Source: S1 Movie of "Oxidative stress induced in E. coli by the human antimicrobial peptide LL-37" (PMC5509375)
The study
The authors flow antimicrobial peptides, mainly the human peptide LL-37, over live E. coli in a microfluidic chamber and use single-cell microscopy to follow growth, the state of the two membranes and oxidative stress, with and without oxygen.

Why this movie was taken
It is an example cell for the membrane measurements in aerobic growth. One MG1655-derived cell (strain JCW10), fixed to a coverslip at 30°C, carries GFP exported to the periplasm. Left: phase contrast (cell outline and length). Right: green fluorescence, which carries two signals in one channel: periplasmic GFP, whose loss would report opening of the outer membrane, and Sytox Green, a DNA stain that fluoresces only after crossing both membranes and binding DNA. Flow of 4 µM LL-37 (the lowest dose that stops growth in a 6 h bulk test) with 5 nM Sytox Green starts at t = 0. The printed clock runs from -5.0 to 29.8 min; 12 s per cycle, 50 ms exposures. No scale bar.

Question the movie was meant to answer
Do cell length and the amount and distribution of green signal change after LL-37 is added, and if so when and where?

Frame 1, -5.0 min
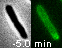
This single E. coli cell is still untreated, and its envelope appears intact. The envelope has two barriers: an outer membrane faced with negatively charged lipopolysaccharide, and an inner membrane that encloses the cytoplasm and DNA and holds the proton-motive force. Between them lies the periplasm, which contains the peptidoglycan wall that the cell must keep extending to elongate. LL-37 is a cationic, amphipathic peptide that, from other work, binds lipopolysaccharide and can then disturb one or both membranes. The experiment asks which barrier fails, when, and whether growth stops with it.

Sytox has not yet been added, so the green signal should be GFP alone. The GFP follows the whole cell outline, with faintly stronger edges in places, as expected for a thin periplasmic shell seen in projection, though noise blurs the rim. It is brightest at one pole, probably because the periplasm is larger there or more of its curved surface is seen edge-on. The retained GFP argues for a sealed outer membrane. The cell is a long, uniformly phase-dense rod, consistent with retained cytoplasm, and narrows slightly near its middle, possibly an early division constriction. One frame cannot show growth, so this length and GFP pattern serve as the baseline.

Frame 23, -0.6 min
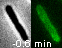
The cell is actively elongating before any peptide reaches it, so its metabolism and wall synthesis are working. Over these 4.4 min it lengthens by roughly 6–8%, in small steady increments. If sustained, that would double its length in very roughly 40–50 min, plausible for aerobic growth at 30°C. One pole stays put while the other advances, probably because the first end is held more firmly to the coverslip. From other work, E. coli inserts new peptidoglycan along its side walls and at the division site rather than at the old poles, so the moving pole is likely being pushed.

The near-midcell narrowing looks somewhat sharper on one flank, which is compatible with early constriction but could be a slight bend.

Periplasmic GFP extends with the cell and is not obviously lost, so the outer membrane is still holding it. The polar bright spot is less concentrated now, though it varies between frames. This growth rate is the reference for LL-37.

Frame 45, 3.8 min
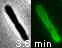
The cell stops elongating within about a minute of the start of LL-37 flow, before either membrane becomes visibly leaky. At its earlier rate it should have lengthened by another 6–8%. Instead its outline lengthens by 2–3% for well under a minute around 0.6–1.0 min, partly at the pole that had been fixed, then returns, so by about 2.4 min it is no longer than at the start of flow and stays flat. A change this brief and reversible is more likely a disturbance from the new flow or focus than growth. In other work with the same peptide dose, growth also halts within 2 min [PMC6338858].

Periplasmic GFP still fills the whole outline, and the outer membrane has not let this roughly 27 kDa protein out. No nucleoid-shaped signal appears, which argues against substantial Sytox entry. The slightly brighter signal toward one pole resembles the pre-treatment pattern.

The growth arrest therefore precedes bulk permeabilization. LL-37 has probably bound the lipopolysaccharide, and some may have crossed through disruptions too small or brief to release GFP, then disturbed wall synthesis or inner-membrane energetics. The movie cannot distinguish these, and a response to the flow itself is not excluded.

The midcell narrowing is now visible on both flanks, favouring a division constriction over a bend.

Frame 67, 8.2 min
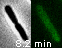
LL-37 now appears to open the outer membrane: periplasmic GFP stays near its earlier level until about 5 min, slips by roughly a tenth by 6.4 min, then drops within about 0.6 min to a little over half by 7.0 min. It then holds almost level until 8.2 min. Photobleaching fits neither the sudden drop nor the pause, because the same repeated exposures continue throughout. The pause suggests that the first openings closed or became too small for GFP again. Outer membranes partly heal in this way under some other peptides, though this is not the usual report for LL-37 [PMC8880245]. Both cell halves and both poles lose the same fraction together. GFP probably spreads through the periplasm faster than it escapes, so the pattern does not locate the leak.

No nucleoid-shaped Sytox signal appears, and the cell stays phase-dense, so the inner membrane still seems to exclude the dye and hold the cytoplasm.

Length remains flat or shrinks by about 1% at the end, while the midcell constriction deepens from roughly three quarters to under two thirds of the width of the flanks. Division may be continuing despite arrested elongation, although local withdrawal of the cytoplasm could look similar. Growth arrest thus precedes detectable GFP loss by several minutes.

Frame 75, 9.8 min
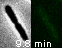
The outer membrane opens a second time, and the cell loses most of its remaining periplasmic GFP. After the pause, the signal drops by half between about 8.4 and 9.0 min, then fades more slowly to about a sixth of its level before loss. LL-37 has probably added or reopened leaks rather than merely kept one small leak open. The cell empties along its whole length, and the formerly brighter pole fades too, so the leak still cannot be placed.

The trace is narrower than before and no longer reaches the poles, as expected if it lies inside the cytoplasm: unexported GFP or autofluorescence fits better than periplasmic GFP. It does not brighten over the nucleoids, so there is no evidence yet that Sytox has crossed the inner membrane.

From about 8.4 min the cell's poles and parts of its interior pale slightly, with a small pale spot near the fixed pole, as if the cytoplasm were drawing back. At 9.8 min the whole cell is dark again and both flanks and constriction look thicker; because the halo changes in the same 12 s, refocusing is likely, so neither the paling nor the shallower constriction can be read as a real reversal. The cell shows no gross loss of cytoplasm. The outer barrier has thus failed while the inner one apparently holds.

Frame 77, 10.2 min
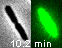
The inner membrane has now failed. Sytox Green enters and binds DNA within one 12 s cycle at 10.0 min, roughly a minute after most of the periplasmic GFP was lost. GFP cannot explain so abrupt a rise, because the cell had already lost nearly all of it.

Sytox first fills roughly the middle half of the cell, centred on the constriction, and by 10.2 min it reaches close to both poles. The light spilling to the cell's sides, which is not saturated, is also strongest beside the constriction and weak toward the poles, so the concentration there is real rather than an effect of clipping. This suggests that LL-37 breached the inner membrane at or near the division site. DNA there would capture dye first, and later dye would have to travel farther to find free sites. In other work, LL-37 preferentially attacks septating E. coli and gathers at the septum [PMC6023007]. A continuous glow does not prove that DNA crosses the constriction.

The cell stays phase-dense and constricted, with at most slight shortening. The membrane therefore admits a small dye without gross lysis, though the breach probably also collapses ion gradients.

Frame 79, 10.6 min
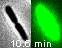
Sytox Green keeps entering through the failed inner membrane and accumulating on the DNA, with no sign yet of the membrane resealing or of all the DNA sites being filled. The saturated signal widens in each 12 s cycle and now extends well past the phase outline on both flanks. This halo is blur from a brighter source, not DNA spilling out. At 5 nM, a cell's volume of medium holds only a few dye molecules, so the DNA must be acting as a sink that keeps drawing dye from the flow.

Brightening alone enlarges a saturated area, but the unsaturated light beside the cell flattens along its length as well: next to the half with the fixed pole it rises from about a third of the midcell level when dye first appeared to about two thirds now. Bound dye is therefore spreading poleward from midcell, as expected if it entered at or near the septum and filled the nearest sites first.

The cell stays phase-dense, so it has not grossly lysed, and its visible pole has drawn in only slightly. The constriction remains distinct, but two frames cannot show whether division is progressing; with the inner membrane breached, sustained active constriction seems unlikely.

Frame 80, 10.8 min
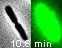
The inner membrane stays open to Sytox Green, and the DNA keeps taking up dye 0.8 min after the breach was first seen. The saturated signal spreads a little further beyond both flanks and both poles in this 12 s cycle, so the dye has not yet filled its binding sites or come to equilibrium with the flow. The unsaturated light beside the cell has become still more even along its length, so both halves now hold much dye and its pattern no longer reveals where it enters.

The cell body remains phase-dense, although the display is clipped at black and would hide a modest loss of contents, and the wall still holds its rod shape. The visible fixed pole has drawn in by about 1% of the cell's length since dye entered, which would fit turgor beginning to fall as ions equilibrate across the leaky membrane, but that is near the error of reading the cell edge. The constriction is unchanged, and the halves remain joined, with no sign that division is advancing.

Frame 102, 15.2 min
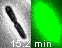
The cell is now shrinking and probably losing cytoplasmic material through its breached inner membrane. It shortens gradually by about 6–7%, which fits falling turgor as solutes and water leave and the stretched wall relaxes. Tightening of the wall could contribute: other work attributes shrinkage under LL-37 to the peptide binding and stiffening the peptidoglycan [PMC6338858]. Most of the retreat is at the pole that advanced during growth, while the other pole stays nearly fixed.

From about 11 min the interior also pales steadily in both halves and turns mottled, with a pale spot near the fixed pole from about 12 min. The clipped display may hide an earlier start, so there is no clear delay after dye entry. Shrinkage alone should concentrate the contents, so this fading suggests that dry mass is escaping; other LL-37-treated cells lose cytoplasmic GFP within 15 min [PMC6338858]. Regrouping of DNA, ribosomes and proteins, possibly bound by entering LL-37, could add to the mottling. The wall still keeps the rod shape, and the halves remain joined at an unresolved constriction, so this is leakage rather than bursting.

Sytox signal rises until about 12.5 min, then falls by nearly a fifth. Net dye accumulation has ended, but this does not show that the membrane has resealed: photobleaching, LL-37 displacing dye from DNA, or dye self-quenching could each lower it.

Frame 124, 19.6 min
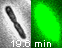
The cell has stopped shrinking but keeps losing phase density, so turgor loss seems largely finished while its contents continue to change. Both poles stay put within edge-reading error, suggesting that the wall has relaxed to a length it can hold without much internal pressure. Meanwhile the interior pales gradually in both halves, and the separate pale patches merge into a lighter core within a darker rim. Slow escape of proteins and other macromolecules is the simplest explanation, because shrinkage can no longer be changing their concentration much. LL-37 could also be rearranging DNA and ribosomes, and a slight focus change could accentuate the rim. The advancing pole's end stays darker than the rest of its half, so the remaining contents are uneven.

The rod and its constriction persist, with no sign of separation or bursting. Sytox signal contracts slowly, but its halo still reaches far beyond the cell, so much dye-bound DNA remains inside. Its decline still cannot be assigned to dye loss, displacement or bleaching.

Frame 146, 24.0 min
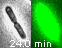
The cell keeps paling for about three more minutes and then nearly stops changing, so loss or rearrangement of its contents is running down. The interior lightens by about the same amount in both halves, more slowly than over the previous interval, and levels off at about 22.5 min. Both poles stay where they were and the length is unchanged, so the rod holds its relaxed length, with no sign of regrowth or recovered turgor. The pale spot near the fixed pole lasts and becomes paler behind its dark rim, suggesting a stable region of low dry mass there, perhaps where the cytoplasm has withdrawn or its contents have separated.

The two halves remain joined. The constriction looks darker now, but it varies between frames, so this does not show that division has resumed.

Sytox signal falls by a further tenth or so, to about 60–65% of its peak, with fluctuations between frames. Much of the dye-bound DNA therefore probably remains inside, while saturation hides its distribution and the movie cannot give the cause of the decline.

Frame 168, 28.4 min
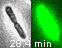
The cell remains a permeabilized, relaxed rod, with no regrowth, separation or bursting almost half an hour into LL-37 exposure. Both poles and the length are unchanged within edge-reading error, so the wall still gives the cell its shape but is no longer being stretched or measurably extended. The interior pales only a few percent more, part of which is a drift of the surroundings, so loss of contents has nearly ended. The pale spot near the fixed pole stands out more strongly, while the finer mottling shifts between frames. The constriction no longer looks darker, confirming that its appearance at 24.0 min was a fluctuation.

Sytox signal falls by about a fifth, mostly by about 26 min, then fluctuates with little further trend. Bleaching, displacement by LL-37 or loss of dye or DNA could each cause this, yet the halo still far exceeds the cell. Much of the chromosome probably stays trapped inside the wall. The lack of recovery fits lasting damage, but this movie cannot show whether the inner membrane is still open; in other work, fresh Sytox entered cells at once after an hour in LL-37, so both membranes stayed permeable [PMC6338858].

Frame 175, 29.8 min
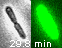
The cell does not visibly change in these last 1.4 min: it stays a relaxed, permeabilized rod with both poles in place, its halves joined at the constriction and the pale spot near the fixed pole still present. Sytox signal is slightly lower at the end, though it fluctuates by nearly as much between neighbouring frames; over the whole decline it has fallen to a little under half of its peak, while much of the DNA probably remains inside the wall. The retained shape shows only that the wall has not failed grossly.

Over the whole movie, growth stops within about a minute of LL-37, the outer membrane releases GFP in two main steps between about 6.4 and 9 min, and the inner membrane admits Sytox at 10.0 min, first around midcell. Shrinkage and loss of phase density follow. Arrest thus does not require bulk leakage through either membrane, although subtler membrane damage could cause it. No recovery is seen, but death is not directly tested.

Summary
An *E. coli* cell grows by extending its wall under turgor, behind an outer membrane that retains periplasmic GFP and an inner membrane that holds the cytoplasm and excludes Sytox. Before treatment the cell lengthened 6–8% in 4.4 min. Elongation stopped within about a minute of LL-37 flow, while GFP stayed in place. Periplasmic GFP then left in two main steps, from 6.4 to 7.0 min and from 8.4 to 9.0 min, each roughly halving the signal, with a level pause between, so the outer membrane probably opened, partly closed and opened again. At 10.0 min the inner membrane failed: Sytox bound DNA within one 12 s cycle, first around the constriction, and spread toward both poles in under a minute. The cell then shortened 6–7% by 15.2 min and paled steadily from about 11 to 22.5 min, probably through loss of turgor and cytoplasmic material, perhaps with stiffening of the wall by LL-37. It ended as a relaxed, constricted rod without regrowth, separation or bursting. Sytox signal peaked near 12.5 min and fell to a little under half by the end, for reasons the movie cannot separate.

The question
Yes, both change, and the movie answers clearly when but only partly where. Length increases until LL-37 arrives, shows no lasting gain afterward (a brief 2–3% rise near 1 min reverses), and falls from about 10 min, mostly before 16 min. GFP still fills the cell at 3.8 min, is about half gone from 7.0 to 8.2 min and is down to about a sixth at 9.8 min. Sytox signal rises abruptly at 10.0 min, peaks near 12.5 min and then declines. GFP fades equally in both halves and at both poles, so the outer-membrane leak cannot be placed. Sytox first covers the middle half of the cell, and the unsaturated light beside the cell confirms that it starts at midcell, supporting entry near the septum; in other work LL-37 prefers septating cells [PMC6023007]. With one cell and no flow-only control, cause and generality remain open.

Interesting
1. The constriction deepens between about 4 and 8 min although elongation has stopped. Septal wall synthesis may tolerate LL-37 longer than side-wall synthesis, or the cytoplasm may simply withdraw locally. Confidence: fairly high that it deepens, low on cause. Test: image FtsZ and fluorescent D-amino acids, with a septation inhibitor as control.

2. GFP escapes in two main steps separated by more than a minute of near-constant signal, before the inner membrane fails. Openings may form, close or clog, then reform as LL-37 accumulates; partial healing is known for other peptides but not usual for LL-37 [PMC8880245]. Confidence: high on timing, low on mechanism. Test: compare periplasmic proteins of different sizes, LL-37 doses and labelled LL-37 across many cells, with bleaching controls.

3. Paling begins by about a minute after Sytox entry but takes more than ten minutes to level off, and leaves a lasting pale spot near one pole. Dye spreads quickly while larger contents may escape slowly, or LL-37 may reorganize the cytoplasm. Confidence: high on the slow course, low on cause, and the exact start is hidden by the clipped phase display. Test: track cytoplasmic proteins of several sizes, ribosomes and DNA, alongside quantitative phase imaging.

